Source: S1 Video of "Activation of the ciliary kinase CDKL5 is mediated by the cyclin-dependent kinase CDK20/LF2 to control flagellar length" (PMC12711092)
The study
The authors study the kinase CDKL5 in flagella of the green alga Chlamydomonas reinhardtii and in mouse cilia. They use mutants, tagged proteins, live imaging and mass spectrometry to ask how the kinase is regulated and what it does for flagellar length, composition and motility.

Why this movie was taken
It is the wild-type reference (strain 21gr, untreated) for swimming behaviour, to be set beside a similar clip of a CDKL5 mutant, lf5. Single panel, many free-swimming cells in liquid. There is no fluorescent marker: according to the methods, swimming was recorded under red light, to minimise responses to light, on an inverted microscope with a 10x phase objective. The printed clock (top left) runs from 17:25:24.565 to 17:25:27.725, about 3.2 s over 142 frames, so about 22 ms per frame. The stated resolution is 0.615 µm per pixel; there is no scale bar.

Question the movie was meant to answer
How do wild-type cells swim, in terms of path shape, speed and changes of direction?

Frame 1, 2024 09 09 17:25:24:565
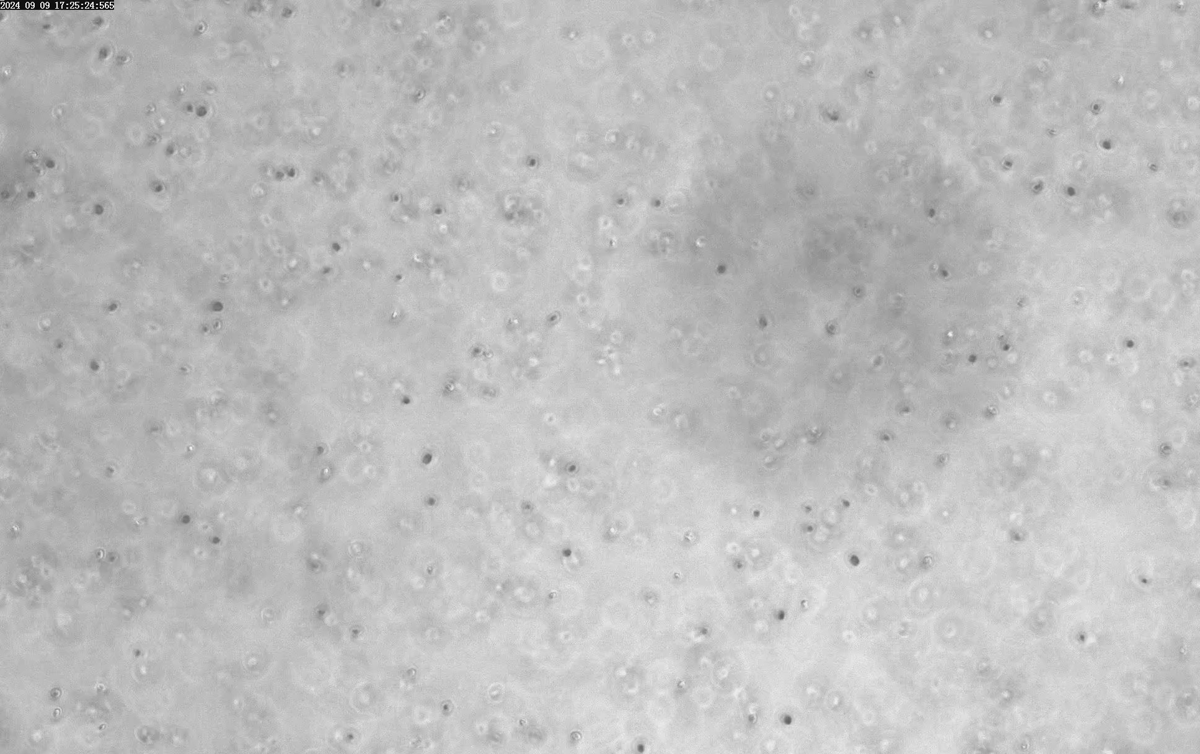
Each body here is a single Chlamydomonas cell that normally swims with two anterior flagella of about 10-12 µm. From other work, dynein motors slide the axonemal microtubules to drive a breaststroke at roughly 50-60 beats per second, pulling the cell forward at about 100-150 µm/s. The stroke is slightly non-planar, so the cell also rolls about its long axis, one to two times a second, and traces a helix (PMC7617974). Steering comes from unequal beating of the two flagella, which light sensed at the eyespot normally biases; red light barely excites those channelrhodopsins, so the paths should mostly reflect the motor's own behaviour. Flagellar length is held steady by a control system that includes CDKL5, and lf ("long flagella") mutants such as lf5 lose that restraint. This clip sets the wild-type baseline for speed, path shape and turning.

The cells are dispersed singly or in loose groups through a deep layer of liquid: some bodies are compact and dark in the focal plane, while others blur into rings above or below it. Cells can therefore swim in three dimensions and leave focus without stopping. Flagella are not resolved, and one still cannot show which cells are swimming, so motility has to be read from displacement in later frames.

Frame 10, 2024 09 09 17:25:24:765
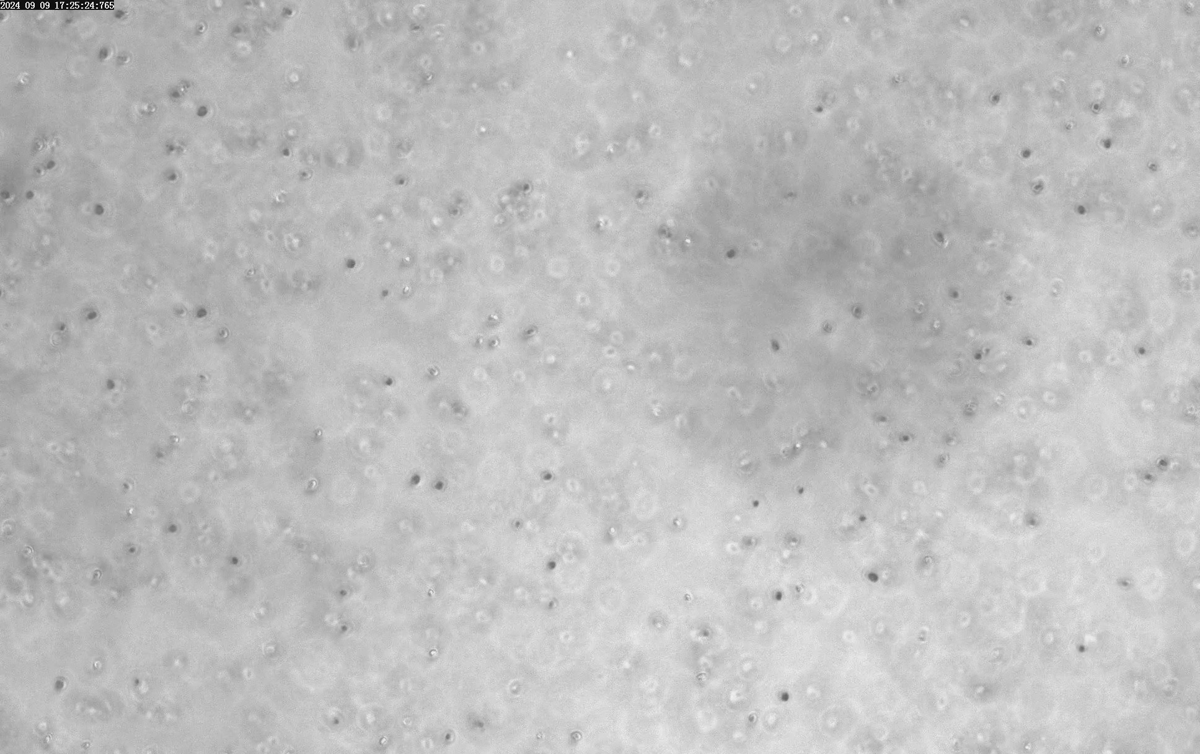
Most of the cells are swimming under flagellar power, each on its own heading. Tracked in-focus cells advance about two body lengths in 0.20 s. For a roughly 10 µm cell that is near 100 µm/s, within the usual wild-type range, though motion out of the plane is not counted. In the left-central area two cells pass side by side in opposite directions, which bulk flow or Brownian drift could not produce. Their steps are fairly even, with no stop or reversal, so forward breaststroke swimming is probably continuous, although the flagella are still unresolved.

The followed paths are nearly straight or gently curved. At typical rates this interval covers 10-12 beats but less than half a body roll, too short to show a helix or measure turning frequency. The lack of a common heading fits weak phototactic steering under red light.

A minority of cells stay in place, probably stuck to the glass or immotile, and give a check that the liquid is not streaming.

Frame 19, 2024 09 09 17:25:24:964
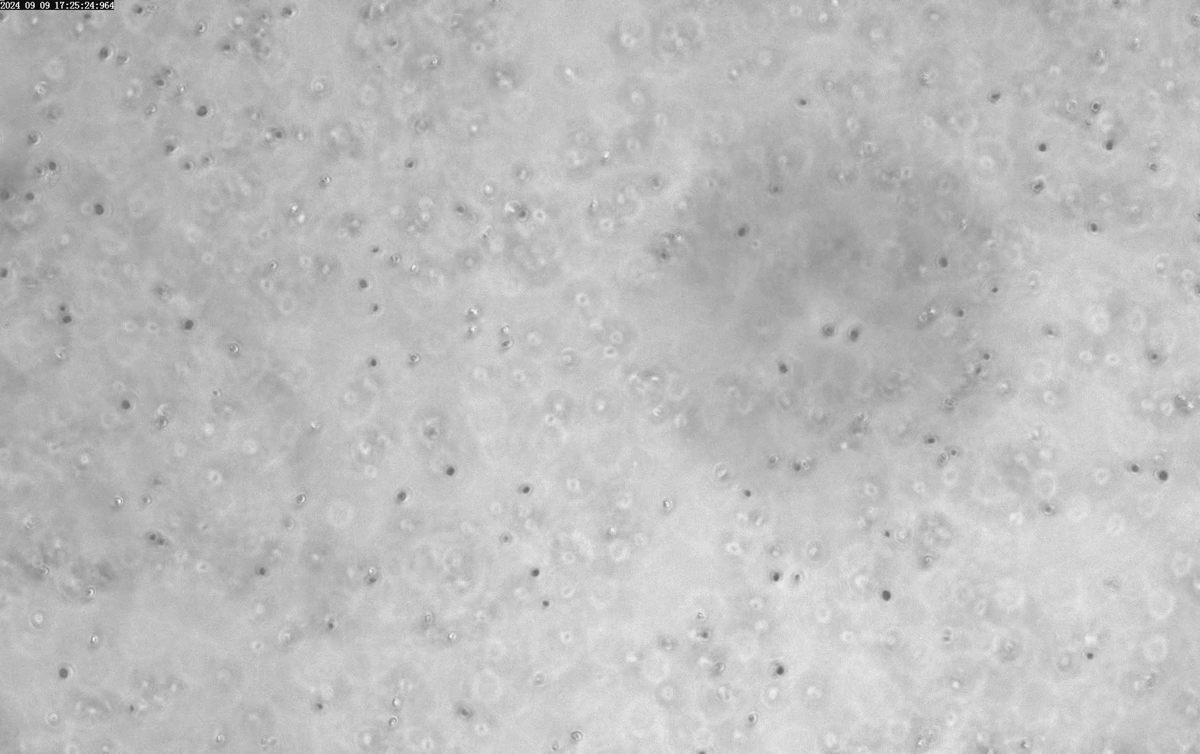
The swimmers keep up steady forward propulsion, with no sudden stop, reversal or sharp turn in the cells I could follow. Most in-focus swimmers again cover about two body lengths in 0.20 s, so speed holds close to the earlier estimate. At this scale viscosity halts a cell almost at once when its flagella stop, so sustained travel implies continuing beating. Dynein-driven breaststrokes are probably running without a break, though the flagella are unresolved.

The paths stay straight or bend gently. One dark cell at lower right curves slightly as it advances, which could be part of its helix or a small imbalance between its flagella. The left-central pair separates, and two cells near the right edge pass each other and move apart without visibly scattering.

Some swimmers blur while advancing, so they are leaving the focal plane and their full speed is underestimated. Cells in the shaded patch move as fast as the others, giving no sign that dimmer red light slows them.

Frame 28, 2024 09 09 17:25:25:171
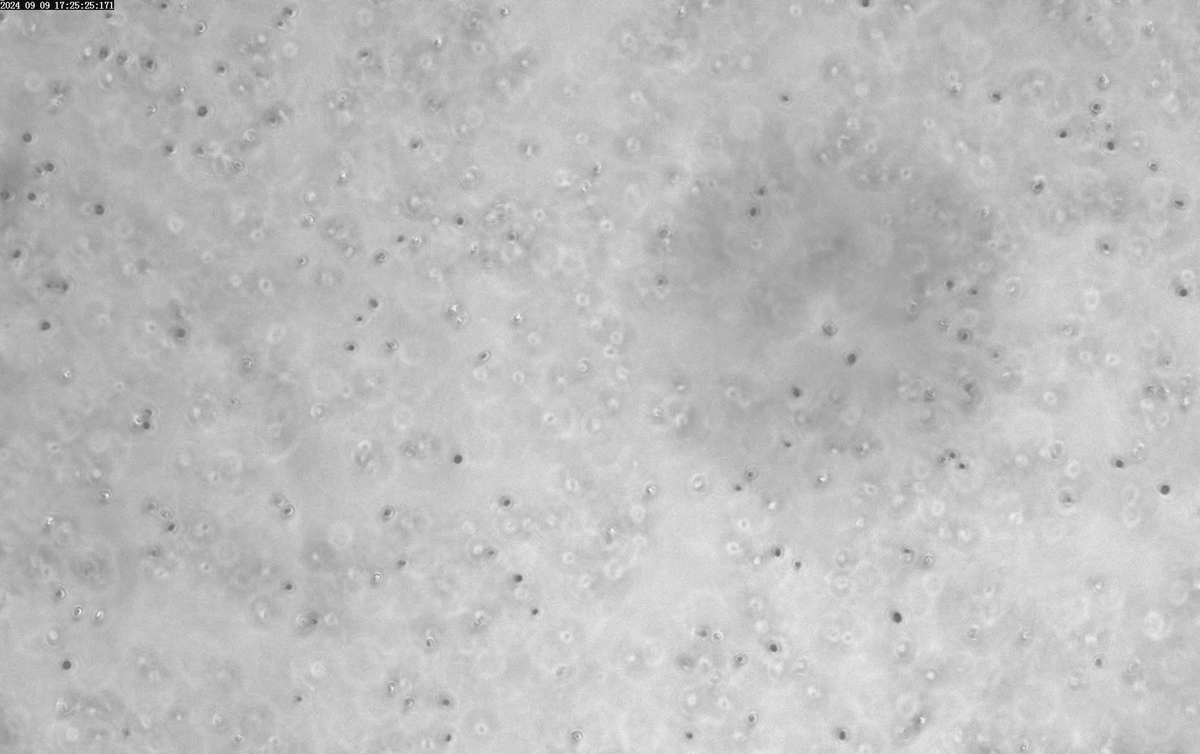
The cells keep pulling themselves forward without pause, but projected speed now clearly differs between them. The dark cell at lower right and the one below the shaded patch each advance about two body lengths in 0.21 s, whereas a cell near the right edge steadily covers little more than one. That is roughly 65-120 µm/s, a wider spread than my earlier single figure suggested. Slower swimmers may beat more weakly or less often, or may be swimming partly in depth.

Below the shaded patch, one cell of a close pair stays put while its neighbour swims away, so the travel is self-powered.

About 0.6 s has now passed, and the helical path begins to show in some cells. One swimmer at lower left-centre has swung to one side and back by roughly 7-8 µm while advancing, and another at the lower right edge of the patch bends by about 45° without stopping. Swings at this pace fit a body rolling one to two times a second with slightly unequal flagella (PMC7617974), rather than steering. Other paths stay almost straight, probably because their helix is narrower.

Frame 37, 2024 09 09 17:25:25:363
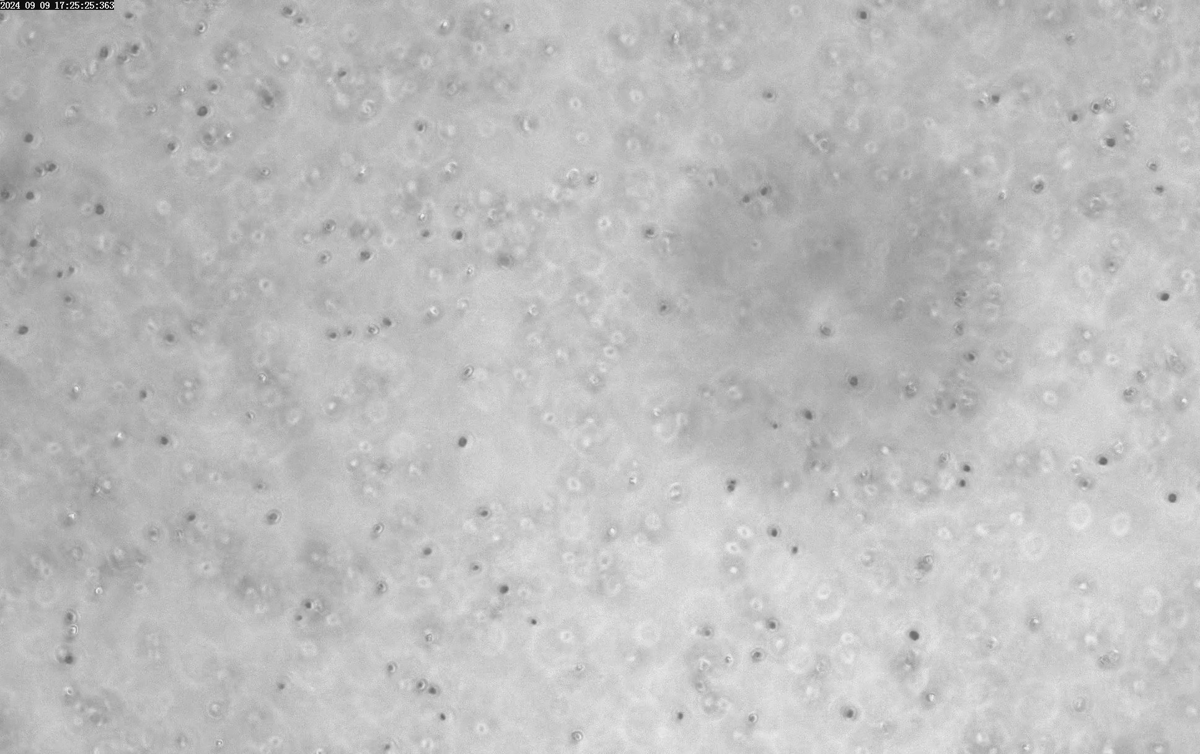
The wild-type cells are still swimming steadily, and the slower ones now look genuinely slower rather than foreshortened. One compact cell near the right edge advances little more than a body length in 0.19 s (roughly 60 µm/s) and stays sharp. Enough motion in depth to hide a full-speed stroke should have blurred it, so its flagella are probably beating more weakly or less often. The dark cell at lower right again covers over two body lengths in an almost straight line, without surges or pauses.

At the lower right edge of the shaded patch, two cells that have been swimming nearly side by side stay within about 1.5 body lengths, inside combined flagellar reach if they share a depth. Neither stops or recoils, but each bends away from the other by roughly 40°. This could be one swing of each cell's helix or a mild deflection; their later courses should help to tell.

Inside the patch, one swimmer bends gently while its neighbour goes straight, and a third cell barely moves. Such independent paths fit each cell's own flagellar balance rather than flow. After 0.8 s, the cells I could follow show no reversal.

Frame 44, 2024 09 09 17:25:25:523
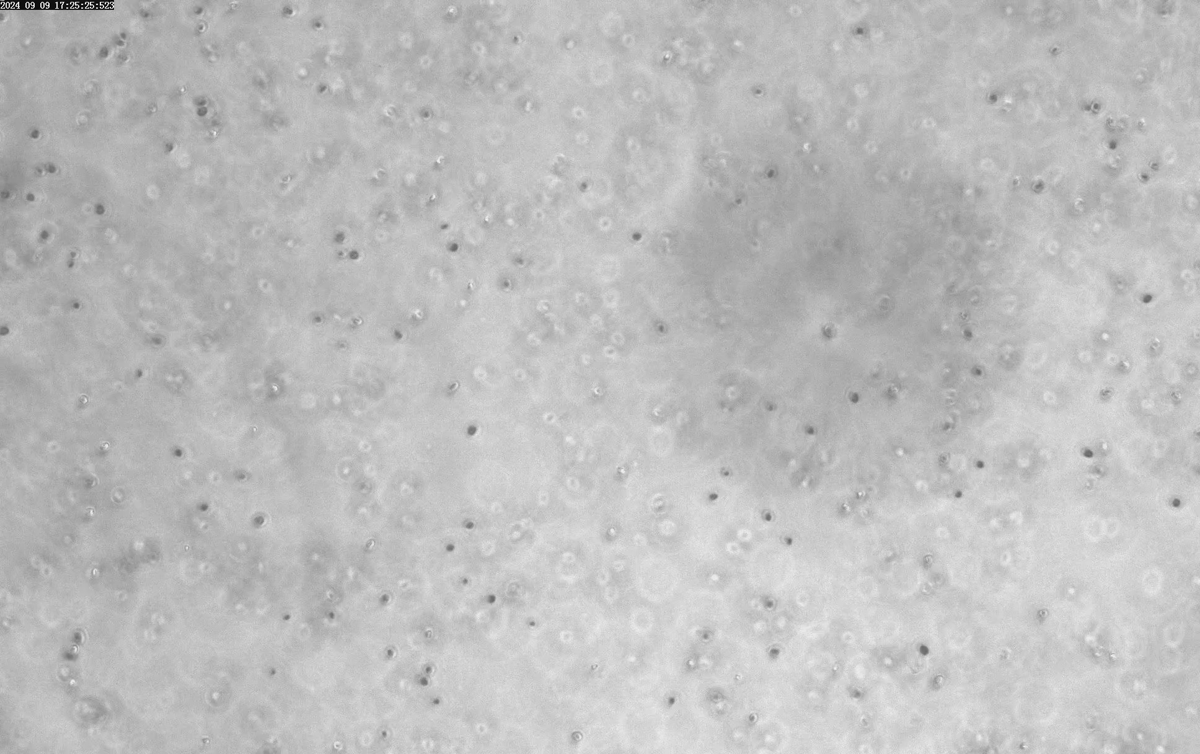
The cells keep swimming steadily, and the two that came together at the lower right edge of the shaded patch now part on clearly diverging headings, from about one and a half body lengths to nearly four. Neither stops, but both have curved since their closest approach, one by about 50-60° to one side and the other to the opposite side. Each may simply be following its own helix; a mild deflection by the neighbour's flagella or flow is not excluded.

The dark cell at lower right and one crossing the lower part of the patch advance between 1.5 and two body lengths in 0.16 s, or 105-120 µm/s, in even steps. If they beat at the usual 50-60 Hz, that is roughly 2 µm net per breaststroke. Each stroke includes a slip backward during recovery, but one frame spans about a whole beat, so this surge is averaged out and smooth travel cannot prove an even stroke.

At the right edge, one sharp, compact cell moves only about half a body length (near 35-40 µm/s), extending the slow end of the range. Probably its beat is weak or slow, though modest motion in depth could contribute. I see no clear reversal among the followed cells.

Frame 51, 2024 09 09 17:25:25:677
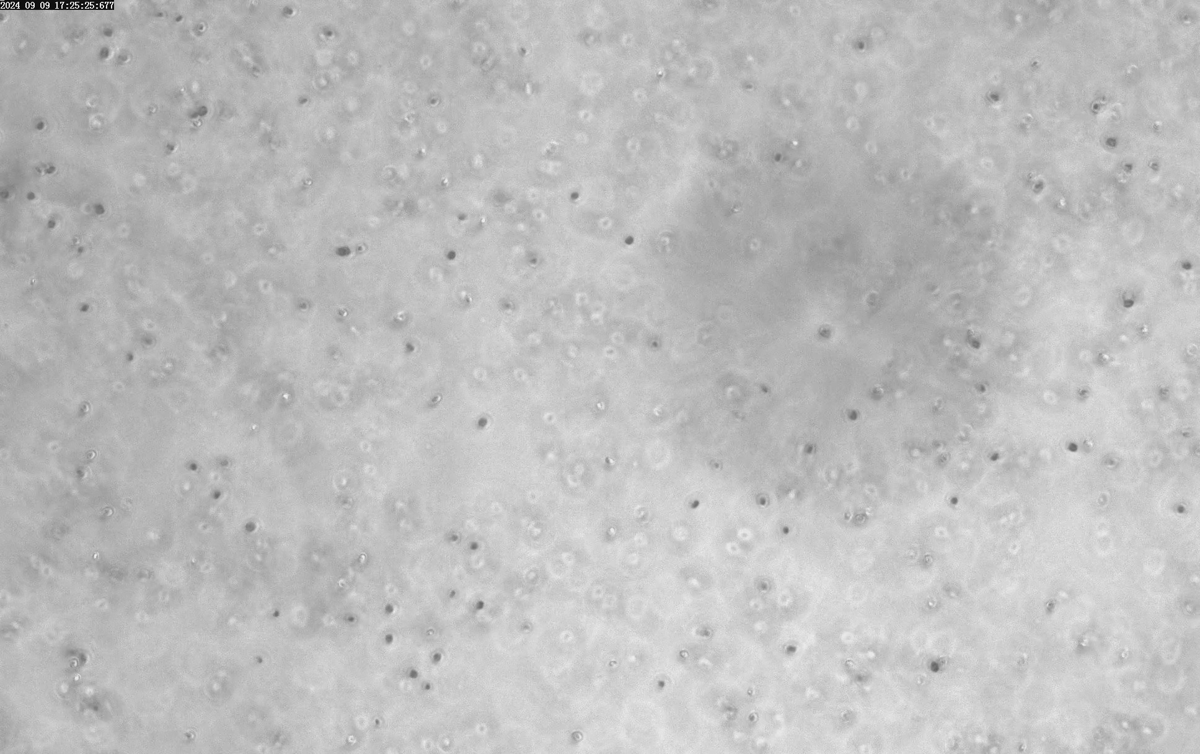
The cells are still swimming without interruption, and in the left-central area two of them have just met. Their bodies start a little over two body lengths apart and, one frame before this one, overlap almost completely. Two solid bodies at the same depth could not do that, so one is most likely crossing above the other; whether flagella touched, and whether either cell turns, can be judged from where they go next.

Elsewhere propulsion is steady. The dark cell at lower right advances nearly two body lengths in 0.15 s (roughly 120 µm/s) in even steps, and two neighbours in the lower part of the shaded patch run almost parallel. Near them another cell barely moves, which argues against flow carrying them.

The sharp, slow cell at the right edge again covers little over half a body length (about 45-50 µm/s). Its low speed has therefore persisted, probably reflecting a weaker or slower beat rather than a momentary hesitation. I see no clear reversal among the cells I followed.

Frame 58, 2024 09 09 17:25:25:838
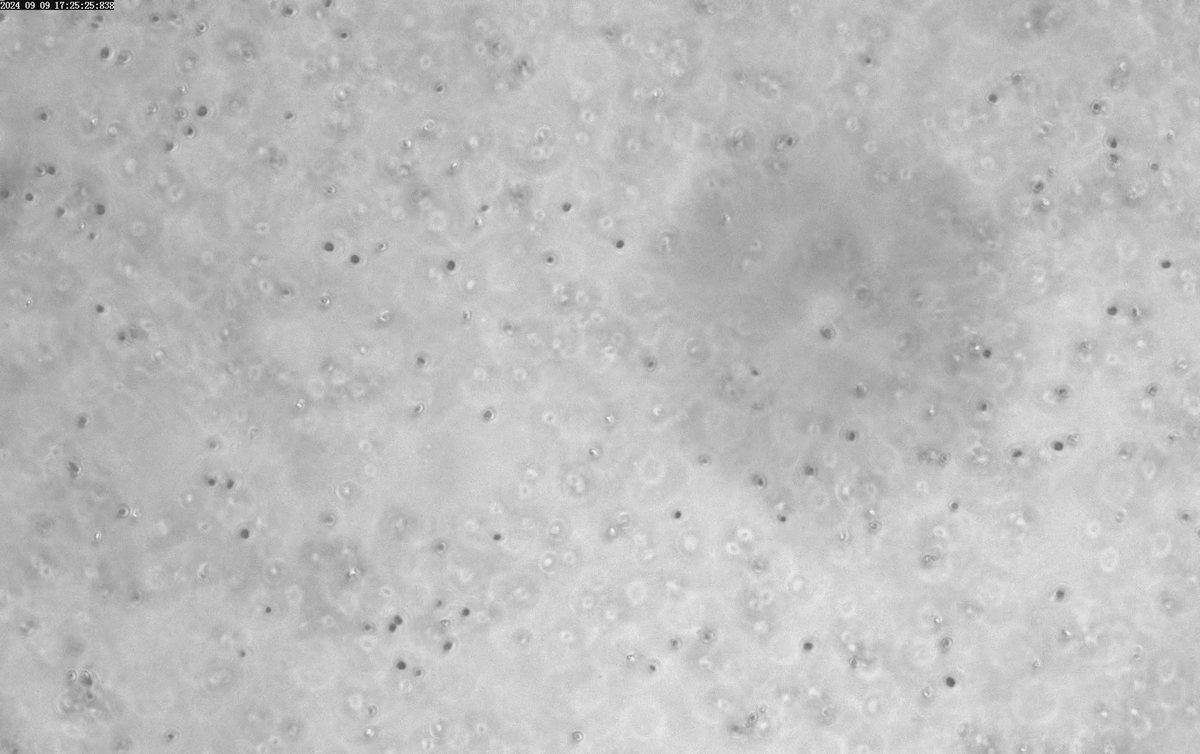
The two left-central cells that met have come apart without sticking, and both are still propelled. One leaves toward the upper left and the other toward the lower right. Each moves a little over one body length in 0.16 s (about 75 µm/s), and they end more than two body lengths apart. Because their bodies overlapped almost fully and the two departing headings continue the two arriving ones, they crossed at different depths rather than rebounding. In Chlamydomonas generally, a strong stimulus can trigger a calcium-dependent switch to backward swimming for about half a second; neither cell pauses, so there is no sign of that here. Lasting flagellar adhesion is not expected, because 21gr is a single mating type.

The dark lower-right cell moves nearly two body lengths almost straight, roughly 120 µm/s. The slow right-edge cell makes about 55 µm/s and is starting to lose focus, so it is now also moving in depth. The cell at the patch centre barely moves while its neighbours swim past.

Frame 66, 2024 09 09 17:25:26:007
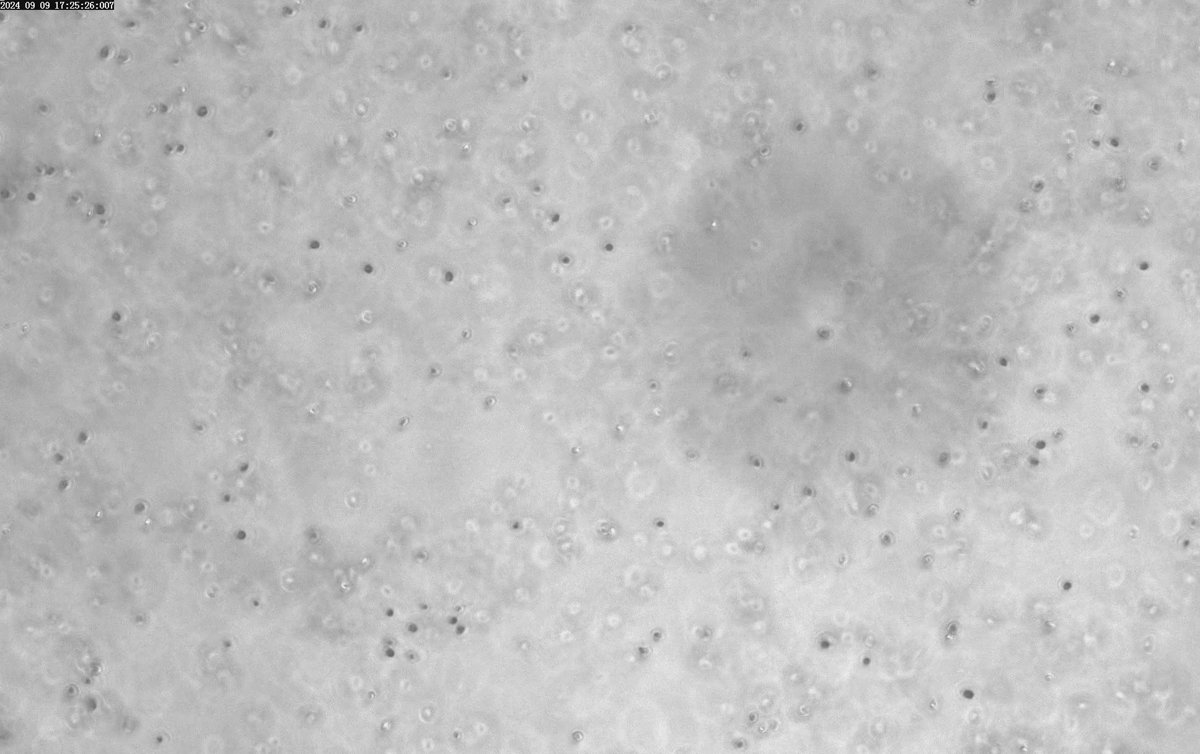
The cells keep up continuous propulsion, and another close encounter forms, at the edge of the shaded patch. Two cells swim nearly head-on, each covering nearly two body lengths in 0.17 s (about 110 µm/s), until they lie side by side less than two body lengths apart. Neither clearly slows beforehand, so there is no sign that they sense each other at a distance; whether they pass undeflected is not yet shown.

The left-central pair separates to about five body lengths, each advancing roughly 1.5 on an unchanged heading, as expected after a crossing at different depths.

The dark lower-right cell again reaches about 120 µm/s. The slow cell followed at the right edge blurs as it nears the margin at about 60 µm/s. A different cell, farther up that edge, sharpens while its projected speed drops to about 45 µm/s, so it is probably turning into the depth of the liquid as it reaches the focal plane. Another cell near the lower right also sharpens, confirming travel in depth.

